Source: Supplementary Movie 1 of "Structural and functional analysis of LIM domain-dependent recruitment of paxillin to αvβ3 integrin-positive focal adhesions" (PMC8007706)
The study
The authors express wild-type or mutant β3 integrins, together with the adapter protein paxillin, in cultured mouse NIH-3T3 fibroblasts that have very little β3 integrin of their own. They use live imaging and other methods to study how paxillin and integrin behave in focal adhesions, the sites where cells attach to the substrate.

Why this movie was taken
It is the wild-type reference for companion movies of cells with mutant β3 integrins. The cell expresses wild-type β3 integrin fused to GFP (β3WT_GFP) and paxillin fused to mCherry (mCh_pax). No drug or other treatment is mentioned. It is a single panel with two merged colours: green is taken to be the integrin and magenta the paxillin, so overlap looks whitish; the paper gives no colour key for this movie. Living cells on glass in serum-containing medium were imaged by confocal microscopy (60x objective, 37 °C), one frame per minute; the printed clock runs from 0 to 10 min. Scale bar 10 µm.

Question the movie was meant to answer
How do adhesions containing wild-type β3 integrin behave over 10 minutes, in position, shape and number?

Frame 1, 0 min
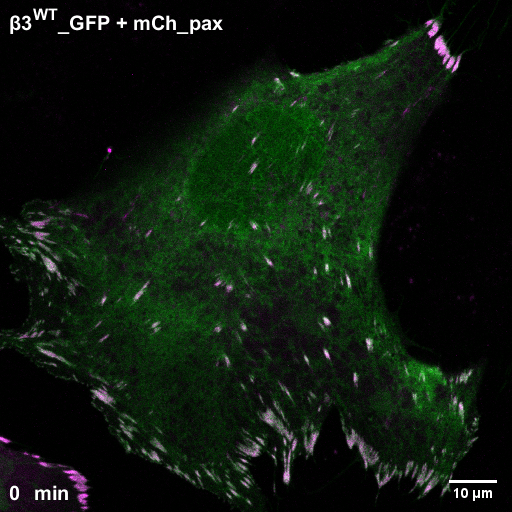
The fibroblast grips the glass through focal adhesions, where αvβ3 integrins span the membrane, bind matrix proteins (here probably vitronectin and fibronectin from serum) and connect through talin to contractile actin. Paxillin joins on the cytoplasmic side as a scaffold for signalling that helps govern adhesion assembly and turnover. In other fibroblasts, small adhesions form behind an advancing edge, then either disassemble or mature and elongate under actomyosin pull; those at the rear slide or release. The movie asks how much of this happens within 10 minutes when β3 is wild type.

The cell is now well spread and anchored mainly at its periphery. β3 and paxillin overlap in elongated plaques crowded along the broad, lobed margins and pointing roughly outward, as expected if stress fibres pull on them. The concave edges between anchor points carry few adhesions, suggesting they are held under tension. Smaller adhesions lie beneath the cell body and nucleus. A narrow extension ends in thick, paxillin-rich plaques with thin fibres beyond, so it is probably a retracting tail, though one frame cannot establish direction. Diffuse β3 probably reflects integrin in the plasma membrane and secretory compartments. A neighbouring cell's adhesions show paxillin but little β3-GFP, so they probably rely on other integrins.

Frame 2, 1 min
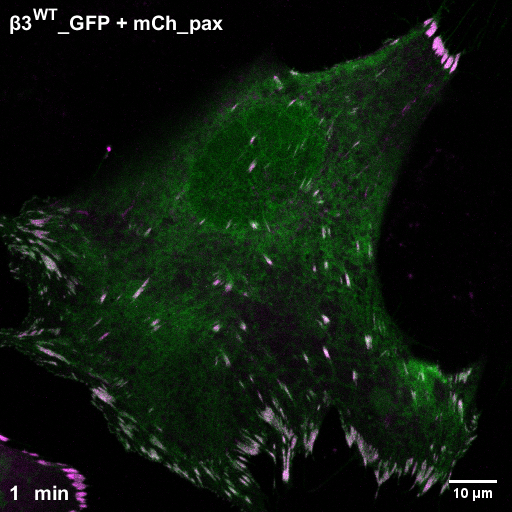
The fibroblast keeps nearly the same set of adhesions through this minute, but several already slide. The large plaques along the lobed margins and the small adhesions beneath the cell body can be matched one to one. A common shift of about 0.35 µm, shared by debris on the glass, is drift. Beyond it, the paxillin-rich plaques at the end of the narrow extension move roughly 0.3–0.5 µm toward the cell body, and the adhesions under the nucleus about 0.2–0.4 µm. One step this small is near the measurement limit, so it only hints at a retracting tail.

A persistent plaque need not have static contents. Other work finds that stationary adhesions are maintained by balanced, rapid exchange with the cytosol [PMC4040925], so molecules here are probably being replaced while talin and actin keep the site under load. Steady intensity cannot show that exchange.

Between the nucleus and the extension, a thin streak lengthens and gains paxillin, and a small cluster begins to brighten at the flank of one lobe, so some sites are probably still assembling. β3 also stays concentrated in a patch beside the concave edge without matching paxillin, probably in folded or ruffling membrane rather than in adhesions.

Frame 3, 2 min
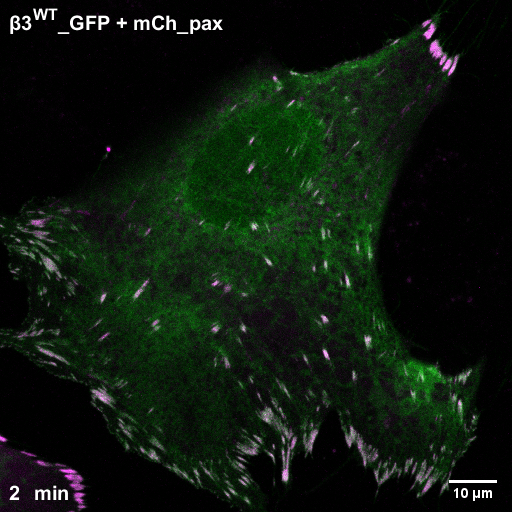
The fibroblast goes on sliding the anchors of its narrow extension while most other adhesions keep their shape and orientation. Relative to debris on the glass, the paxillin-rich plaques at the tip move about 0.2–0.8 µm closer to the cell body, the largest one farthest. This is the second step in the same direction, which supports a retracting tail. In other cells, adhesions slide centripetally when actomyosin pull exceeds their adhesive strength [PMC11217342]. The plaques stay intact here, and the adjoining concave edge has not clearly drawn in.

The adhesions under the nucleus also creep, by about 0.1–0.4 µm, so the tail is the fastest part of a wider pattern rather than an isolated case.

Turnover is limited to small sites. Under the nucleus a short new spot gains paxillin while a neighbouring thin streak fades, and because the two change in opposite directions, focus alone is an unlikely cause. The small cluster at the lobe flank brightens again, probably by continued adhesion assembly. The marginal plaques and those around the notch match the previous minute.

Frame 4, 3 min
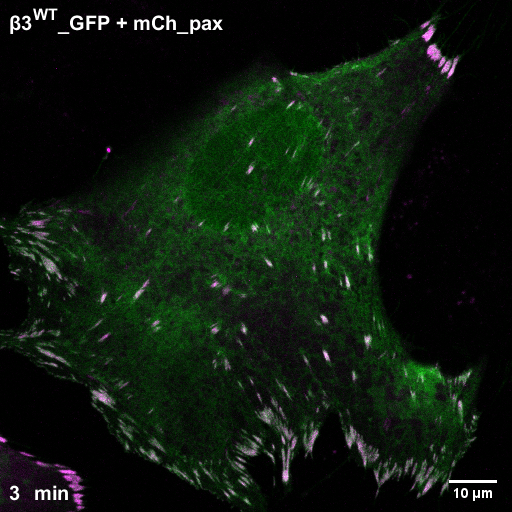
The narrow extension now looks like a retracting tail, because its adhesions have slid inward for three minutes in a row. The paxillin-rich plaques at its end move about 0.4–0.7 µm toward the cell body in this minute, more than the drift of the debris, and the largest moves most. It also becomes rounder and pulls apart from its smaller neighbours, so the row of plaques is being reshaped as it is dragged rather than moving as a rigid block. Paxillin remains strong, so the cell is moving adhesions that still grip. Probably actomyosin tension is outpacing the bonds at their outer ends while new integrins engage at the inner ends, though this movie shows neither actin nor bond turnover.

The movement is strongest at the tail but not confined to it. Adhesions under the nucleus have crept about 0.4–1 µm since the start, too slowly to stand out between neighbouring frames. Probably tension acts across the whole cell, and the tail yields to it most readily. The marginal plaques move least, and the long concave edge has not clearly drawn in. The small cluster at the lobe flank keeps growing, which points to local assembly alongside the sliding.

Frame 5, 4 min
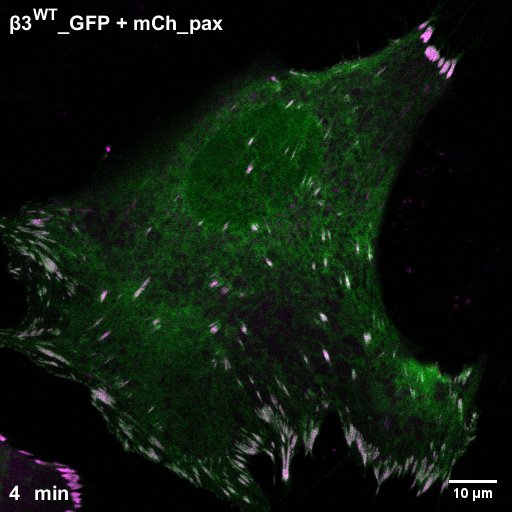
The cell keeps drawing in its narrow extension, which strengthens the retracting-tail reading. The paxillin-rich plaques there shift another 0.35–0.65 µm toward the cell body relative to debris. They remain bright, with gaps now clear between the largest and its neighbours, and thin fibres still extend beyond them, probably membrane tethers left attached to the matrix. Sliding therefore continues without wholesale disassembly, as expected if contractile pull exceeds the hold at the outer ends. The adhesions under the nucleus creep about 0.2 µm in the same minute.

Between the nucleus and the extension, the thin β3- and paxillin-containing streak that brightened at 1–2 min has faded and looks shorter, so it probably formed and is now disassembling within a few minutes. Along the extension's upper edge, thin streaks containing both proteins become clearer, probably adhesions assembling there as load shifts. A wide plaque beside the notch begins to fray into narrower streaks.

Most other plaques match one to one, so wild-type β3 adhesions here mostly outlast four minutes while still being pulled and reshaped.

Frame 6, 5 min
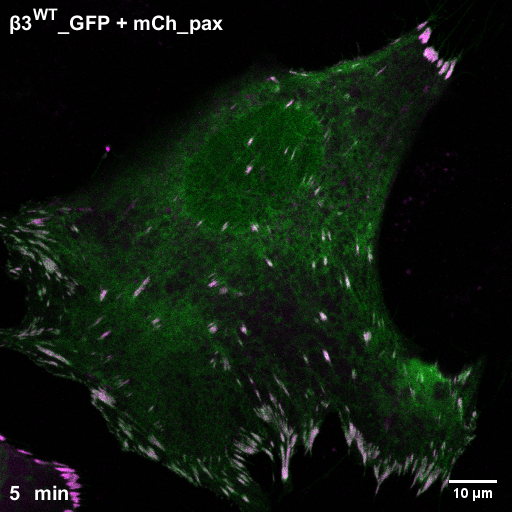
The fibroblast continues to draw in its narrow extension by sliding its anchors. The paxillin-rich plaques at the tip move another 0.2–0.4 µm toward the cell body, the largest more slowly than in recent minutes, while the adhesions under the nucleus shift by only about 0.1 µm. The plaques stay bright, with fibres still trailing beyond, so the cell still grips there. This slow, repeated movement suits a sustained contractile pull better than abrupt detachment.

Beneath the nucleus and cell body, most small β3- and paxillin-containing adhesions match the previous minute in shape and orientation, yet they are not all in steady state. The young spot under the nucleus gains more paxillin, so it is probably still maturing, while the long streak beyond the nucleus continues to fade. Because gain and loss occur side by side, local turnover explains this better than a focus change.

β3 along the extension's upper edge is essentially unchanged, but the paxillin-containing streaks there are sharper, as expected if adhesions are being reinforced along an edge under tension.

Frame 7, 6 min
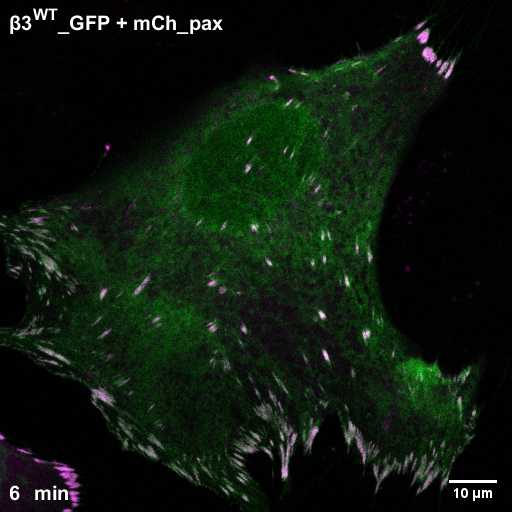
The fibroblast keeps most of its wild-type β3 adhesions through a sixth minute, and the narrow extension retracts evenly. All the tip plaques followed move about 0.3–0.4 µm toward the cell body relative to debris, so they behave like anchors sharing a common pull. They remain strongly paxillin-positive, with fibres still extending beyond them, so the tip has not let go. The adhesions under the nucleus creep about 0.1–0.2 µm.

Turnover elsewhere is clearer than before. Two thin streaks inward of the wide fraying plaque lose both paxillin and β3, and a short streak at the nuclear border, already weakening for several minutes, fades further. A steady decline in chosen sites while bright neighbours keep their signal points to disassembly rather than a focus change. In the opposite sense, the cluster at the lobe flank and its neighbouring streak are still gaining both proteins.

The cell therefore combines long-lived, slowly sliding adhesions with a smaller group that forms or dissolves within minutes. The large marginal plaques keep their places most closely.

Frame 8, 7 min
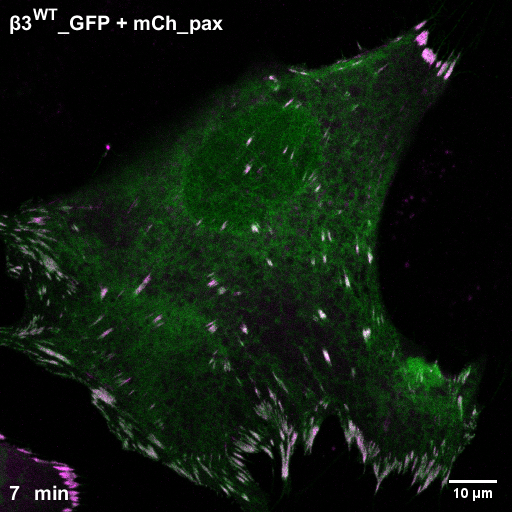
The fibroblast keeps hauling its narrow extension inward while the adhesions under the nucleus creep far more slowly. The plaques nearest the upper edge and the largest plaque move about 0.35–0.5 µm, but the thin plaque beside the long concave edge moves only about 0.15 µm, so load or grip may differ along the row for this minute. The smallest plaque in the row has become a small spot, probably because it is disassembling as its neighbours carry the load. Fibres still extend beyond the tip, so the cell has not let go.

Along the extension's upper edge a spike gains a paxillin-rich base, probably a filopodium or retraction fibre acquiring an adhesion. Between two lobes on the far side of the cell, membrane that had been still starts to edge forward. This small protrusion needs another frame to confirm it.

Beneath the cell body, one small adhesion of a neighbouring pair dims in both paxillin and β3 after a brief brightening, while its partner stays bright. This only returns it to its earlier level, so it looks like flicker rather than the scaffold leaving before the integrin.

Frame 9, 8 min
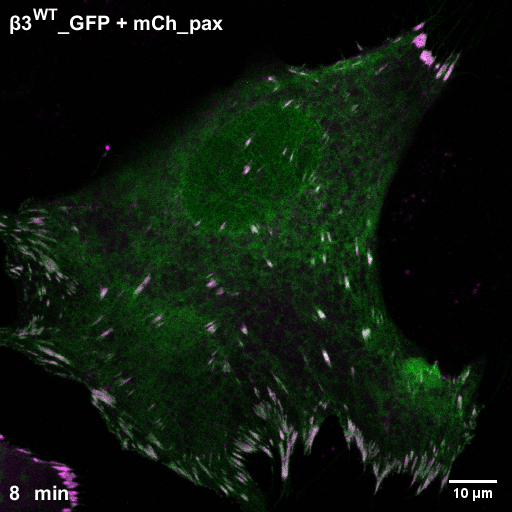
The cell now advances on one side while it draws in on another. Between two anchored lobes opposite the tail, thin membrane fills part of the gap, its edge moving roughly 1–2 µm in this minute, so the advance hinted at 7 min is a protrusion. Adhesions had been assembling at the lobe flank beside it for several minutes, and these may give the new membrane something to push from, although this movie shows no actin.

The tail continues to retract. Its paxillin-rich plaques move about 0.2–0.5 µm relative to debris, and the adhesions under the nucleus about 0.1–0.2 µm. Fibres still reach beyond the tip and there is no sudden release, so bonds are probably yielding and re-forming gradually under contractile pull. The smallest plaque in the row shrinks again, so at least one tail anchor is dissolving rather than only sliding.

The dimmed adhesion of the pair beneath the cell body stays at about the same level in both proteins, which supports flicker rather than disassembly. The paxillin-rich base of the spike on the extension's upper edge strengthens.

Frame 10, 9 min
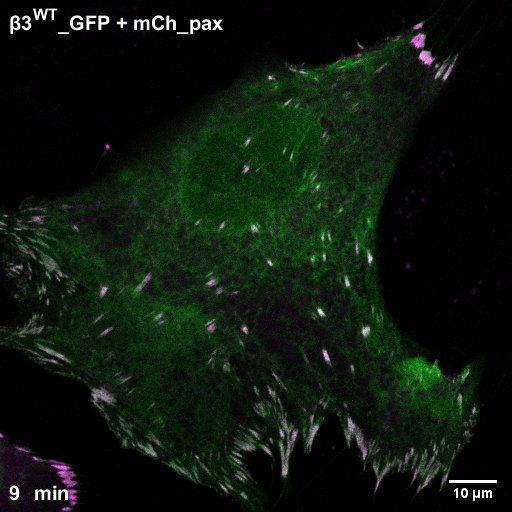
The fibroblast pushes membrane farther into the gap between two lobes, covering about 12 µm² more glass in this minute, the fastest advance so far. The new membrane carries β3 and faint spots with some paxillin, which could be young adhesions or folds at a ruffling edge.

The narrow extension keeps retracting, its main plaques moving about 0.3–0.4 µm toward the cell body relative to debris. The smallest plaque in the row has almost gone, but the others persist, so the tip has still not let go. The largest sliding plaques are rich in paxillin relative to β3, and other integrins probably share their load. The thinner plaques beside the concave edge carry somewhat more β3 yet slide too, so the tail's geometry and tension probably matter more than how much β3 a plaque contains.

Around the notch, the wide frayed plaque keeps thinning and the thin streaks inward of it are nearly lost, while small spots persist at the notch's inner end. Clustered β3 therefore persists at many sites while others turn over, and individual molecules may exchange at all of them.

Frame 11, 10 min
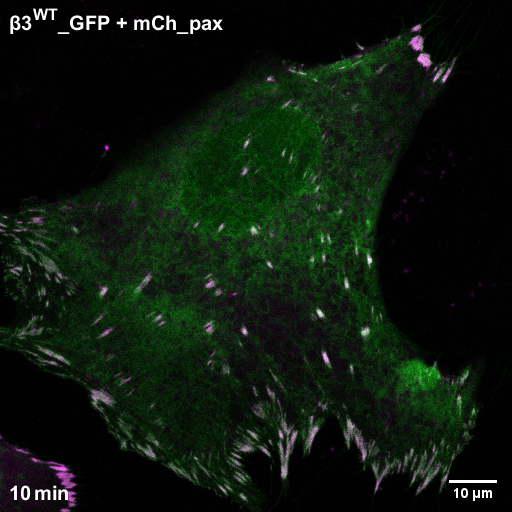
The fibroblast ends the ten minutes with most of its wild-type β3 adhesions still present but many of them displaced. The tip plaques move about 0.15–0.3 µm in this last minute. Relative to debris they have slid about 3–4.7 µm in all, averaging roughly 0.45 µm/min over the first three minutes and 0.3 µm/min over the last two. One small plaque in the row has dissolved, while the main ones keep strong paxillin and still grip, so the tail probably yields by gradual bond renewal under contractile pull.

Adhesions beneath the nucleus and cell body have crept about 1–2 µm, and many at the margins by up to about 1 µm or more, so sliding is graded across the cell rather than confined to the tail. Several thin streaks near the notch and nucleus have gone, and the wide plaque beside the notch is thin and frayed. The membrane between the two lobes advances a little farther, beside adhesions that have grown during the movie.

For this cell, then, opposing matrix and actin forces are balanced loosely enough to allow slow slip. This says nothing about molecular exchange, which would need photobleaching, or about how mutant β3 behaves.

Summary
This fibroblast grips the glass through αvβ3 integrins with paxillin on their cytoplasmic side, probably linked through talin to contractile actin. Over 10 minutes most of its β3 adhesions persist but slide slowly, while one narrow extension draws in. The paxillin-rich plaques at its tip travel about 3–4.7 µm relative to debris, averaging roughly 0.45 µm/min from 0 to 3 min and 0.3 µm/min from 8 to 10 min. The largest slows most, from about 0.65 to 0.3 µm/min. The tip never lets go, although its smallest plaque dissolves by 9–10 min. This supports a retracting tail.

Sliding is graded across the cell. Adhesions under the nucleus and cell body move about 1–2 µm in various directions, and those at the margins move a median of about 0.9 µm, mostly inward. Meanwhile some small sites form and others fade. From 7 to 10 min, membrane advances between two anchored lobes and covers nearly 30 µm² more glass.

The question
The movie answers this partly. Position: most wild-type β3 adhesions persist but creep. Some marginal plaques, such as the tip of the long stalk beside the notch, move less than 0.5 µm, others 1–2 µm, and the tail plaques slide farthest (compare 0, 3, 5, 8 and 10 min). Shape: the largest tail plaque rounds up, and wide marginal plaques thin or fray into narrower streaks, one beside the notch losing about half its paxillin signal. Number: most sites can be matched, but turnover is real. Thin streaks near the nucleus and notch vanish, a spot forms under the nucleus from 2 min, and a cluster at one lobe flank grows from 1 min onward. Faint sites and focus make exact counts unsafe. One cell, one minute per frame and no mutant in view mean the movie cannot show molecular exchange or what is specific to wild-type β3.

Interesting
First, the tail plaques and the β3-poor plaques of the neighbouring cell are rich in paxillin, and both slide inward, the neighbour's by about 2 µm. β3 might strengthen the hold on matrix, but β3-richer adhesions beneath the cell body slide almost as far as the neighbour's, so tension or location may explain it. In other cells, a local rise in actomyosin pull makes weakened adhesions slide [PMC11217342]. Confidence is low. Tracking sliding against the β3:paxillin ratio in many cells, with traction force microscopy, would test this.

Second, membrane fills the gap between two lobes from 7 to 10 min, after adhesions at the neighbouring lobe flank have been growing for several minutes. It may be a protrusion that follows adhesion assembly while the tail retracts. Confidence is high for the advance, moderate for assembly at the flank, and low for a causal link or for adhesions in the new membrane. Faster TIRF imaging with an actin marker, and Rac or Arp2/3 inhibition, would test it.

Third, a β3-rich, paxillin-poor patch beside the concave edge keeps roughly the same area and brightness, yet the small adhesions within it fade and one is lost by 8–10 min. It could be folded membrane or a pool of unengaged integrin. Confidence is low. A membrane marker, surface β3 labelling and photobleaching would distinguish these.

